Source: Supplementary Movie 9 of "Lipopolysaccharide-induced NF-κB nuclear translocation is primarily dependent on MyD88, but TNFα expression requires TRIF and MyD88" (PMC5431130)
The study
The authors film single immortalised mouse bone-marrow-derived macrophages given lipopolysaccharide (LPS) and test what the TLR4 adaptor proteins MyD88 and TRIF do in NF-κB movement and TNFα promoter activity. The reporter lines carry EGFP-tagged p65 (NF-κB) and mCherry driven by a TNFα promoter.

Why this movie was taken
The label MKO means MyD88-deficient cells. This appears to be the transmitted-light (bright-field) channel recorded alongside the EGFP and mCherry channels, which are separate movies; the caption does not say so. Neither fluorescent reporter is visible here. Bright-field images were used to outline cell bodies for automated measurement; cells that touched another cell or divided were excluded. Single panel, 40× objective with 2× zoom, one image every 3 min; printed clock 0 to 897 min. Imaging began immediately after LPS was added (probably 500 ng/mL, as in the matching figure). No scale bar.

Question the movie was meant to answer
The paper states none for this channel; where are the individual cells and their outlines, and do their shape, position, contacts or number change during about 15 h with LPS?

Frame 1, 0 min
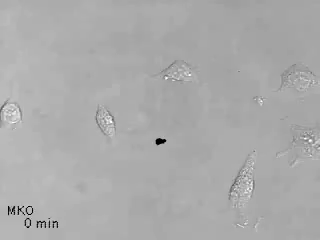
These are macrophages lacking MyD88, filmed from the moment they meet LPS. In wild-type macrophages, other work shows that LPS, handed to TLR4 by CD14 and MD-2, signals through two adaptors: MyD88 acts at the plasma membrane and quickly drives NF-κB into the nucleus, while TRIF acts after TLR4 is internalised into endosomes and activates NF-κB later, along with IRF3. Without MyD88, the TRIF arm must carry most of the response, so p65 entry and TNFα promoter activity are expected to be delayed or weaker. Neither reporter is visible here; refraction by cell edges and organelles shows only how the cells behave.

At time zero the six cells are adherent and well separated, three of them cut by the field's edge. Their shapes suggest differing states of adhesion and polarity: one is compact and rounded, one a short spindle, one long and tapered with thin strands beyond its broad end, possibly retraction fibres, and the others are spread, one with several spiky protrusions. In the matching EGFP-p65 movie of this field the tapered, upper right and left-edge cells each show two dark nuclear areas, so earlier divisions probably failed to separate, and a small free refractile body near the spiky cell also carries the reporter, so it is probably a cell fragment. Granular cytoplasm probably reflects vesicles, lysosomes or lipid droplets. Because LPS has only just been added, this variety is best read as the resting baseline, not a response.

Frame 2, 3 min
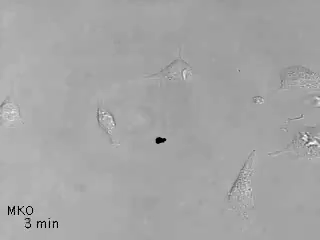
The macrophages are remodelling their actin-rich edges while their bodies stay almost in place. The spindle cell has extended a thin process with a small splayed tip from its lower end, and the upper central cell now has longer, finer processes and a thick refractile ridge on one side, probably a membrane ruffle or fold. The spiky cell also shows bright ridges, and a detached-looking strand lies beside it where an arm had been. The upper right cell has a smoother outline, and the rounded cell looks flatter, though a small focus shift could contribute.

Changes within 3 min are too fast to need new transcription, so they probably reflect local actin assembly and adhesion turnover. In other macrophages LPS can promote ruffling within minutes, but without pre-LPS frames, ordinary motility or disturbance from adding it fits equally well. The tapered cell's strands have gone; they may have been short-lived protrusions at its broad end, so my retraction-fibre reading is uncertain.

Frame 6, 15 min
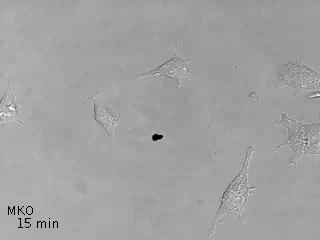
The MyD88-deficient macrophages are repeatedly choosing and abandoning directions: edges advance by actin assembly while weaker protrusions withdraw, with little net travel of the cell bodies. The tapered cell shows this best. Its narrow tip stays anchored while its broad end splits into two lobes by 9 min; one then lengthens into a long arm and the other shortens, as the cell thins behind its tip and puts out a side spike. This probably reflects competition between Rac-driven fronts under Rho-myosin tension.

The spindle cell loses its lower process, ruffles briefly and grows a splayed process at the opposite end. The spiky cell flattens into a broad, many-armed shape. An arm now occupies the site of its "detached" strand, which was probably the rim of a thin attached sheet. The upper central cell's thick fold shifts and disappears, leaving round refractile spots, possibly macropinosomes.

This motility therefore does not require MyD88, but the frames cannot show whether LPS drives it.

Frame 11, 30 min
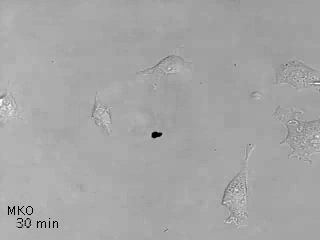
The MyD88-deficient macrophages keep reversing their choice of front, so their protrusions are still exploratory rather than the start of sustained migration. In the tapered cell, the long arm that had seemed to be winning shortens by 18 min and is gone by 21 min, as a new process grows from the other side of its broad end. That process spreads into a ruffled sheet, then partly withdraws by 30 min. The tip at the opposite end has not moved and the neck behind it has thinned, as expected if firm adhesion there resists myosin-driven tension.

The spiky cell exchanges its long lower arm for short scallops and builds a wide, ruffling sheet at its upper arm; a curved ridge there may be a dorsal ruffle or macropinocytic cup. The spindle cell pulls in its splayed process, becomes compact, then partly flattens again.

These outlines do not report NF-κB, but the matching EGFP-p65 movie of the same cells shows p65 starting to fill the nuclei of the spindle and upper central cells at 27–30 min, while the tapered and upper right cells still exclude it. Wild-type cells in the sister movie had already done this by 6–12 min, and cells lacking both adaptors keep dark nuclei, so a delayed TRIF-driven entry fits. No cell divides or forms a clear new contact.

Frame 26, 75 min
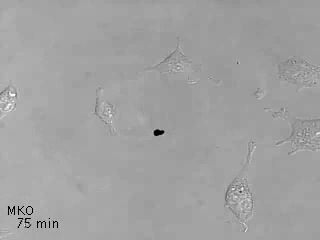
The MyD88-deficient macrophages still explore without committing: over 45 min they build and discard several fronts, yet each body stays near its starting place. In the tapered cell, the ruffled broad end pulls in, spreads again by 45 min and rounds up by 54 min. A long side arm present at 66 min is gone by 75 min, leaving a short hooked process. Its opposite tip still holds, so strong adhesion there probably limits travel.

The upper central cell keeps its tail while other arms come and go. Refractile pieces beyond its body are probably ruffled rims of a sheet too thin to see, though shed membrane is possible. The spiky cell replaces scallops with pointed arms joined by concave edges, suggesting contractile tension between adhesions. The spindle cell becomes more bipolar.

NF-κB is active in some of these cells now: in the matching EGFP-p65 movie the spindle and upper central nuclei stay filled through this interval, the tapered cell's two nuclei fill only partly from about 36 min, and the upper right cell's stay dark. Because MyD88 is absent, TRIF is the likely driver. No shared shape change marks this pulse. A faint edge at a field corner may be another cell arriving.

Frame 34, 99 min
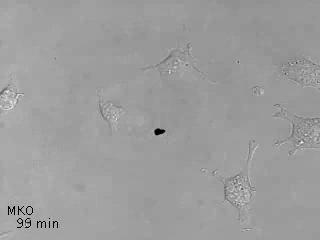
The MyD88-deficient macrophages keep searching without relocating, and the tapered cell now opens a front on a new side. Its broad end spreads at 78 min and throws up a strong curved ruffle by 84 min. Ruffling then appears on its flank at 90 min, and by 99 min a slender process extends there, with refractile pieces beyond. The body becomes more compact and shifts slightly toward the anchored tip, probably because myosin pulls against that adhesion while Rac-driven actin assembly moves to the flank.

The pieces beside the upper central cell are gone by 78 min, when a curved ruffle lies at that margin. This favours the thin-sheet reading over shed membrane. The cell contracts by 84 min, with bright vesicles that are possibly macropinosomes, then grows a long, thin arm by 96 min. The spiky cell keeps its concave edges between splayed arms, consistent with tension between lasting adhesions. The spindle cell broadens into a triangle.

In the matching EGFP-p65 movie p65 leaves the nuclei of the spindle, upper central and tapered cells between about 78 and 96 min, so the TRIF-driven pulse is ending. The cells' shape changes stay asynchronous and give no visible sign of it.

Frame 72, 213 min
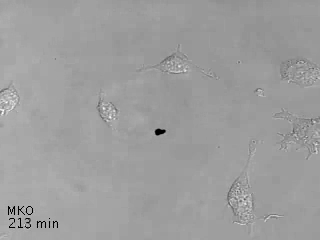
The MyD88-deficient macrophages keep remodelling in place, and after about 3.5 h with LPS they still show no shared shape change or sustained migration. The tapered cell abandons its flank front by 117 min, and its body elongates and settles away from the anchored tip. Its distal end then turns ruffled and broad at 174 min before narrowing again by 195 min. This qualifies my earlier reading of a simple anchored tail: the tip holds, but can also assemble actin. By 213 min a new thin process with a ruffled rim reaches out beside the opposite end.

The upper central cell loses its long arm on one side and regrows one in nearly the same direction by 213 min, perhaps guided by remaining adhesions. The spindle cell compacts between two thin tails. The spiky cell shows bright vesicles, possibly macropinosomes, and a long arm at 195 min that is replaced by short fringes.

In the matching EGFP-p65 movie the nuclei exclude p65 again during most of this interval, so the early NF-κB pulse is over while the motility goes on unchanged. No division or stable contact appears.

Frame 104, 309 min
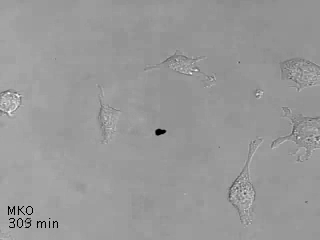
The MyD88-deficient macrophages keep re-using a few favoured sites for protrusion, so their exploration seems to have some spatial memory, probably held in persistent adhesions or microtubules. The tapered cell loses its thin process by 228 min, then its broad end throws out ruffled sheets at 246, 261 and 294 min, each later pulled in, leaving a narrow column. Its opposite tip repeatedly frays and widens, confirming that both ends can assemble actin; two opposed fronts would help explain why the body barely moves.

The spiky cell sends an arm toward that tip by 228 min, retracts it to scallops by 276 min and rebuilds it by 294 min. At 300–303 min a thin process from this arm reaches the widened tip and the two appear to touch, then they part by 306 min, so the neighbours make at most a brief contact. Large refractile compartments inside the spiky cell at 246–261 and 294 min are probably macropinosomes, largely gone by 309 min.

The spindle cell elongates and flattens. The cell cut by the field's edge instead loses its spike and rounds up, probably through weakened adhesion; the matching EGFP-p65 movie still shows its two nuclei, so it is not in mitosis.

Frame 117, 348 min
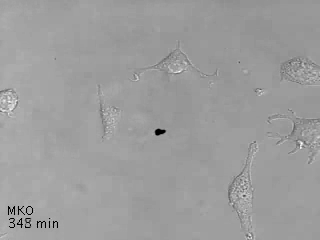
The MyD88-deficient macrophages still switch fronts within minutes, and the tapered and spiky neighbours again come close to touching. In the tapered cell, the broad end fans out at 315 min and narrows by 321 min. Ruffling then opens on the neck near the opposite tip at 330 min and moves to that tip by 336 min, so the whole cortex, not just the two ends, can assemble actin. By 348 min the tip has narrowed and the other end is stretched long, with the body still held between.

At 336 min the spiky cell's arm meets or almost meets the widened tip, then shortens by 342 min, much as it did after their brief touch at 300–303 min. Contact-triggered withdrawal is possible, but this arm has also retracted without a neighbour close by.

The upper central cell loses an arm by 315 min, regrows it, and by 348 min has three thin arms joined by concave edges, consistent with tension between adhesions. The rounded cell grows pointed at 321–330 min, then rounds again undivided; its two nuclei stay distinct in the matching EGFP-p65 movie, so this is a change of adhesion, not mitosis.

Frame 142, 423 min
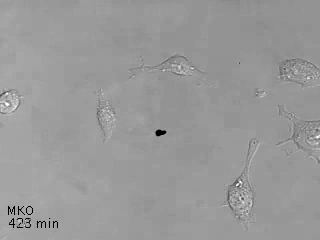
The MyD88-deficient macrophages still explore without migrating, but over these 75 min two of them simplify their shape. The upper central cell makes its long arm on one side by 372 min, loses it by 384 min as a broad sheet forms opposite, then gradually gives up its upper tail, which is gone by 423 min. With that anchor probably released, tension now runs mainly between two opposed arms and the body becomes bipolar.

The tapered cell pulls in its stretched end by 360 min, and fans of ruffled membrane reopen there at 372 and 411 min, again at a favoured site. Its opposite tip briefly splays at 399 min but holds its place. Bright compartments at the neck's base by 423 min are possibly macropinosomes; similar ones appear in the spiky cell from 399 min.

The spiky cell's arm points at that tip without touching it. The rounded cell repeatedly extends a small spike, then smooths its outline, still undivided after some 7 h.

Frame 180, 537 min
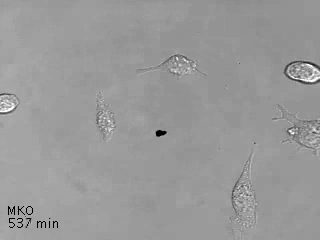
The upper right macrophage has entered mitosis. It is still flat with short fringes at 498 min, but by 510 min it is a thick oval, and by 516 min a smooth one with a strong refractile rim that persists at 537 min. In the matching EGFP-p65 movie its paired nuclear areas vanish between 501 and 504 min, just before it rounds, as expected when the nuclear envelope breaks down; cortical myosin tension and loss of adhesions then probably lift it. The cell cut by the opposite field edge does the same almost in step: its nuclear areas are lost between 507 and 513 min as it becomes smoother and more compact.

The spiky cell captures a particle. A refractile body that carries EGFP-p65, so probably a cell fragment, lies free until about 447 min, meets the cell's upper arm at 453–456 min and is carried to the base of that arm by 462 min. The lump then stays at the body margin, so capture is clear but engulfment is not.

The tapered cell's long-held tip splays at 519 min, then narrows and draws back slightly, so its anchor may be weakening. The upper central cell extends and withdraws an arm; the spindle cell stays put.

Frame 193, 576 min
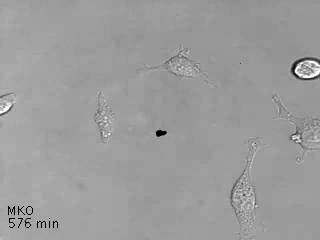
The tapered macrophage re-engages the end I thought was letting go: its tip thins to a thread by 549 min, then a ruffled sheet fans out there by 558 min, the neck thickens and the front is kept to 576 min. This corrects my suggestion of a weakening anchor. The sheet spreads around a small fixed speck just beyond the old tip, so the end advanced, probably by renewed actin assembly.

The upper right cell grows rounder and more refractile and has not divided more than an hour after its nuclei disappeared. It keeps its EGFP-p65, still with no nuclear area, in the matching movie, so prolonged mitosis in a binucleate cell is likelier than early death. The cell at the opposite edge, also without visible nuclei, becomes lopsided, rounded and refractile at one side and flatter and pointed at the other, possibly as it elongates to divide.

The spiky cell's captured fragment still bulges from its margin. The thin EGFP section through the cell largely misses it, so it probably rides high on the cell surface or in a shallow cup rather than inside. The upper central cell cycles one arm through extension and withdrawal, and by 576 min raises a ruffled process near its lost upper tail.

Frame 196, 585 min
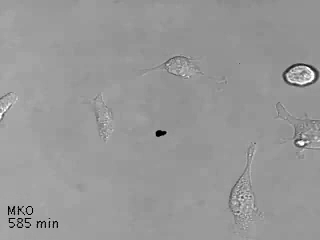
The macrophage cut by the field edge opposite the upper right cell now appears to divide. At 579–582 min a waist separates a rounded, refractile part at the edge from a flatter part beside it, and by 585 min the cell is drawn out as a narrow band, about 70 min after its nuclear areas vanished in the matching EGFP-p65 movie. An actomyosin furrow probably makes this waist, though much of the cell is out of view.

The spiky cell's captured fragment moves within its outline: a knobbly lump at 576–579 min is more compact by 582 min and a smooth, dark-rimmed body by 585 min. The EGFP section near the cell's base still misses it, so it more likely turns or lifts on the upper surface than moves inside.

The tapered cell's new front was short-lived: its sheet collapses by 579 min, just as ruffles flare at the opposite end, and the tip then narrows back to the fixed speck. This fits competition between distant fronts. The upper central cell withdraws its new upper process by 582 min, rounds its body and extends a thin, ruffle-tipped arm by 585 min.

The upper right cell, still rounded in mitosis and undivided, shifts bodily farther into the field while fixed specks stay put, so it is probably only loosely attached.

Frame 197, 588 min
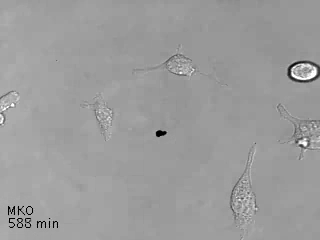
The cell cut by the field edge has probably pulled a sister cell off itself: a small, round, refractile body appears beside it at 588 min, just after its waist narrowed, and lies where its rounded half had been. Division fits this place and timing better than a bleb, although the body is mostly out of view.

The rounded upper right macrophage, probably held by only a few contacts, drifts back toward the field edge, reversing its last shift, while the tapered cell's tip stays at its fixed speck. It keeps a smooth, refractile outline with no furrow or blebs, and the matching EGFP-p65 movie still shows no nuclear area, so its mitosis is unusually long.

The spiky cell's captured fragment loses its smooth dark rim and looks knobbly again within 3 min, as expected if it turns at the surface or in a still-open cup, though focus could contribute. A process beneath it lengthens, showing local actin assembly.

The upper central cell's ruffled arm tip becomes a thin thread as its opposite arm extends and a fine spike rises from its back, so protrusion is again shared among several sites.

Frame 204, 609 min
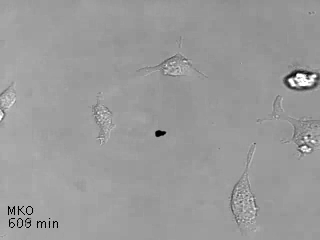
The rounded upper right macrophage ends its long, quiet rounded state and its cortex becomes violently active. It stays a smooth oval to about 600 min, becomes slightly uneven at 603, bulges at 606 and by 609 min is a knobbly, intensely refractile mass. This comes about 105 min after its nuclei vanished in the matching EGFP-p65 movie, and p65 still fills the body, so mitotic exit with blebbing and cleavage at more than one site is now the leading reading. In other binucleate cells multipolar mitosis is common, especially without normal p53 (PMC3208627). Apoptosis remains possible, and nothing here links it to TRIF.

The round body beside the cut-off cell persists and carries EGFP-p65, so it is a cell body rather than a bleb, probably a sister. Dark areas reappear in the main cell from about 594 min, consistent with nuclei re-forming.

The spiky macrophage spreads a ruffled fringe beneath its captured fragment by 600 min, then withdraws it, and its upper arm turns into a branched process on a thin neck. The fragment remains near the margin, so complete uptake is still unproven. The tapered cell ruffles briefly at its broad end while its tip holds.

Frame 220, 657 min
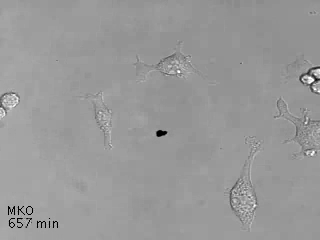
The upper right macrophage cleaves into several bodies. A deep cleft splits the knobbly mass in two at 612 min, more lobes separate from about 618 min, and by 633 min they are smooth, granular and clearly outlined, with three at the field edge at 657 min. The intense refractility fades and the lobes keep their EGFP-p65 in the matching movie, so their membranes are probably intact; multipolar or incomplete division of this binucleate cell fits better than apoptotic fragmentation. The faint, ragged sheet beside them overlies an EGFP-p65 body with a dark, nucleus-like centre from about 615 min, so it is probably a thinly attached daughter, though a neighbour is possible.

At the opposite edge, the cut-off cell loses its point and rounds by 657 min beside its round companion. The main body shows two nuclear areas and the companion at least one, supporting sisters after mitosis rather than a cell preparing for it.

The tapered cell keeps a narrow tip to 624 min, then builds a ruffled head by 642 min, reopening a familiar protrusion site. The spiky cell's captured fragment remains at its margin. The upper central cell retracts its upper spike, then regrows one and fans out a side arm by 657 min, so these cells stay motile.

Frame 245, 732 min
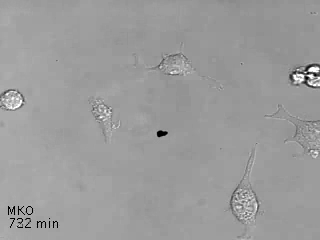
The two bodies at the field edge opposite the upper right cell merge again. At 657–660 min the rounded cell and its companion are still separate; by 663 min one outline covers both, and by 666 min there is a single, larger round cell. It stays round without a furrow, and by 732 min the matching EGFP-p65 movie shows three nuclear areas in it. Regression of the cleavage furrow, leaving a multinucleate macrophage, fits best, though part of the cell is out of view.

The upper right cell's bodies also fail to separate or spread. Two are visible at 681 min, three by 708, then a knobbly, intensely refractile cluster at 720–732 min. EGFP-p65 surrounds separate dark, nucleus-like areas in two of them at 669–681 min, so these are probably nucleated products of a failed or multipolar division, while continued blebbing may mark a dying one. The faint sheet's outline fades by 681 min.

The tapered cell pulls its ruffled head back to the fixed speck by 696 min as its other end fans out, again consistent with competing fronts. The spiky cell's captured fragment is still at its margin and still bright with EGFP-p65 more than four hours after capture, so it has not been digested; stalled uptake or surface attachment is likely.

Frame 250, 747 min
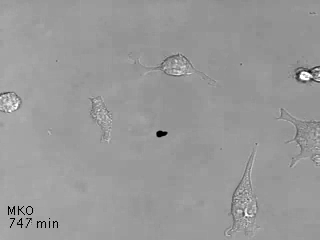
The tapered macrophage has reopened the front opposite its held tip: ruffles appear there at 735 min, narrow by 738–741 and fan into a wide fringe by 744–747 min. The oval body is drawn into a wedge, probably because actin assembly and new adhesions at this front pull against the anchor. Two rounded areas side by side in its body match the two dark nuclei of the EGFP-p65 movie, so the cell is binucleate; a strongly refractile crescent beside one of them at 747 min may be a dorsal ruffle or macropinosome.

The spiky cell trims one branch of its upper arm and grows a new lower arm beside its captured fragment. The fragment changes from knobbly to round and granular, then oval, and still carries EGFP-p65, as expected of a deformable piece of cell that has not been broken down.

The upper right cell's bodies keep rearranging, leaving one small, intensely refractile lobe with fine surrounding projections beside a larger one. Blebbing of one unhealthy product of the failed division fits, though some bodies may have left view.

The upper central cell withdraws its spike, and a seemingly detached strand proves to be an arm tip. The spindle cell loses its side ruffle and elongates, while the merged, multinucleate cell drifts outward.

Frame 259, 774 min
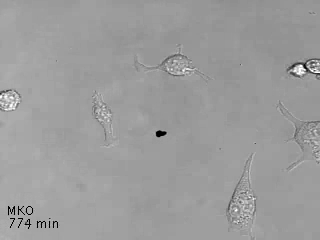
The tapered macrophage is losing hold of its long-kept tip. It gathers its opposite fringe into a pointed oval by 756 min, and by 762 min the tip has pulled back from the fixed speck; it splays at 765 min, then narrows, still short of the speck at 774 min. Partial adhesion turnover under myosin tension probably explains this, although the tip has re-advanced before. The opposite end meanwhile ruffles again and sends a thin process toward the field edge, so the cell may be shifting toward that front.

The spiky cell trims its forked upper arm and extends its lower one. Its captured fragment moves toward the field edge and is no longer distinct here by 762 min, but the matching EGFP-p65 movie still shows it bright at the cell's margin, so it has slipped largely out of view rather than been taken up.

The small upper right lobe keeps changing knobs and points within minutes beside a smooth oval one. This suggests active, ATP-dependent cortical blebbing rather than an inert remnant, and both bodies retain EGFP-p65, so lysis has not occurred; apoptosis of that lobe remains possible.

The upper central cell regrows its upper spike, and the spindle cell ends with a splayed foot. The merged edge cell stays round.

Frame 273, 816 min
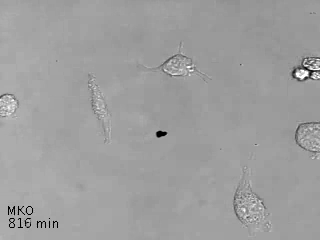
The spiky macrophage enters mitosis and gives up the adhesions that had supported its arms for hours. It still has both arms at 789 min, but they are short by 795, reduced to corner points by 801, and by 810 its concave edges have become one smooth, convex outline that persists at 816. In the matching EGFP-p65 movie its large nuclear area is present at 795 min and gone at 801, so the nuclear envelope breaks down as the arms withdraw; integrin adhesions probably release while cortical myosin tension rises, as in the upper right cell at 504–516 min. The small refractile piece beneath it is the captured fragment, still bright with EGFP-p65 about six hours after capture.

The spindle cell makes a real, if short, move: its upper process lengthens into a splayed head by 810 min, then granular cytoplasm fills it by 816 as the lower end narrows. The tapered cell's neck pulls farther back, leaving faint strands, probably retraction fibres, while ruffles flare at its opposite end, supporting a shift toward that front. The upper right bodies remain clustered, with three again visible.

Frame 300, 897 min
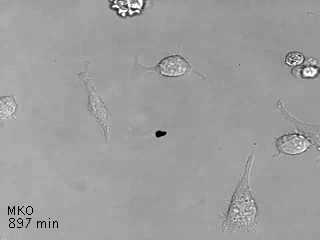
The spiky macrophage divides. It is a large smooth round body to 837 min, becomes smaller and more refractile at 840, and at 843 min a dark cleft separates it from a second body at the field edge, as expected of an actomyosin ring closing, about 45 min after its nucleus vanished in the matching EGFP-p65 movie. The visible daughter stays oval to 870 min and regrows fine processes by 882, when a flat, long-armed cell appears against it. By 897 min both carry nuclear areas in the EGFP-p65 movie, so the flat cell is very probably its sister. Loss of MyD88 and 15 h in LPS therefore do not prevent division here.

That speed contrasts with the roughly 105 min mitosis of the upper right cell. Its bodies stay clustered without spreading, one smooth and EGFP-rich, one with a dark, nucleus-like centre, one intensely refractile and perhaps dying: failed or multipolar division fits best.

The tapered cell's tip re-extends almost to its speck while its opposite end fans out, correcting my suggested shift. The merged edge cell regains small points, suggesting re-adhesion. A knobbly, refractile cell at the top edge appears only in the last image, probably loosely attached or floating in, and possibly dying.

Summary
Macrophages explore by assembling actin at their edges while adhesions and myosin tension restrain the body. These MyD88-deficient cells did this from the first minutes in LPS, without a shared shape change or sustained migration. The tapered cell alternated fronts at opposite ends (99, 657, 897 min), its tip repeatedly returning to nearly the same place. The upper central cell reused arm sites, and the spindle cell elongated and shifted only slightly, mainly after 800 min.

The main later events were three mitoses, identified with the matching EGFP-p65 movie of the same field. The upper right, binucleate cell lost its nuclear areas at 504 min, stayed round, blebbed at about 606 and became a persistent cluster of bodies. The binucleate cell at the opposite edge lost its nuclei by 513 min and narrowed at 579–588, but its halves apparently merged again at 660–666 min into a cell with three nuclei. The spiky cell lost its nucleus by 801 min and divided at 843.

The outlines did not report signalling. In the EGFP-p65 movie p65 filled the spindle and upper central nuclei from 27–30 min to about 80 min, the tapered cell's only partly and the upper right cell's not at all. Wild-type cells responded by 6–12 min, and cells lacking both adaptors kept dark nuclei, which fits a delayed TRIF-driven pulse. The matching mCherry movie shows no cell signal at its display setting.

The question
The movie answers it largely. Six original cells can be located, three of them cut by the field edge, and thin lamellae make some outlines uncertain. Shape changes continually (0, 99, 657 min), while most positions change little. Contacts are rare early: the spiky and tapered cells appear to touch only briefly at 300–303 min. Later contacts follow division: bodies cluster from 612 min, and the spiky cell's probable daughters touch by 897. Cell number rises by one clear division; the other two mitoses leave a cluster and a multinucleate cell. The tapered, spindle and upper central cells are the best candidates for whole-movie outlining. Wild-type cells in the sister movie also remodel in place, and one rounds by 816 min and is a lobed cluster by 897; cells lacking both adaptors also round, and one body becomes two by 843. MyD88 loss is therefore not needed for these behaviours, and without untreated cells LPS cannot be credited.

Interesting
First, protrusion sites seem to have memory. The tapered cell reopened fronts at both ends for 15 h, and its tip repeatedly returned to one speck. Lasting adhesions, microtubules or a sticky patch of substrate could explain this. I am confident of the recurrence, not the cause. Image paxillin and tubulin, then repeat on uniform and micropatterned substrates.

Second, mitotic outcome tracked nuclear number: the spiky cell, with one visible nucleus, divided about 45 min after nuclear breakdown, while both binucleate cells that entered mitosis failed to separate, one after about 105 min. Extra centrosomes could cause this, and other tetraploid cells often divide multipolarly when p53 is defective (PMC3208627). Three cells cannot prove it, and death of some bodies is not excluded. Test with histone and centrosome reporters, caspase and membrane-integrity dyes, and a no-LPS control.

Third, the spiky cell captured an EGFP-p65-positive cell fragment at 453–456 min, yet the fragment stayed bright at its margin through mitosis, about seven hours later. Surface attachment or stalled uptake is likely; digestion is not. I am confident of the capture, less of where it lay. A pH-sensitive dye, a membrane label and z-stacks would distinguish these.

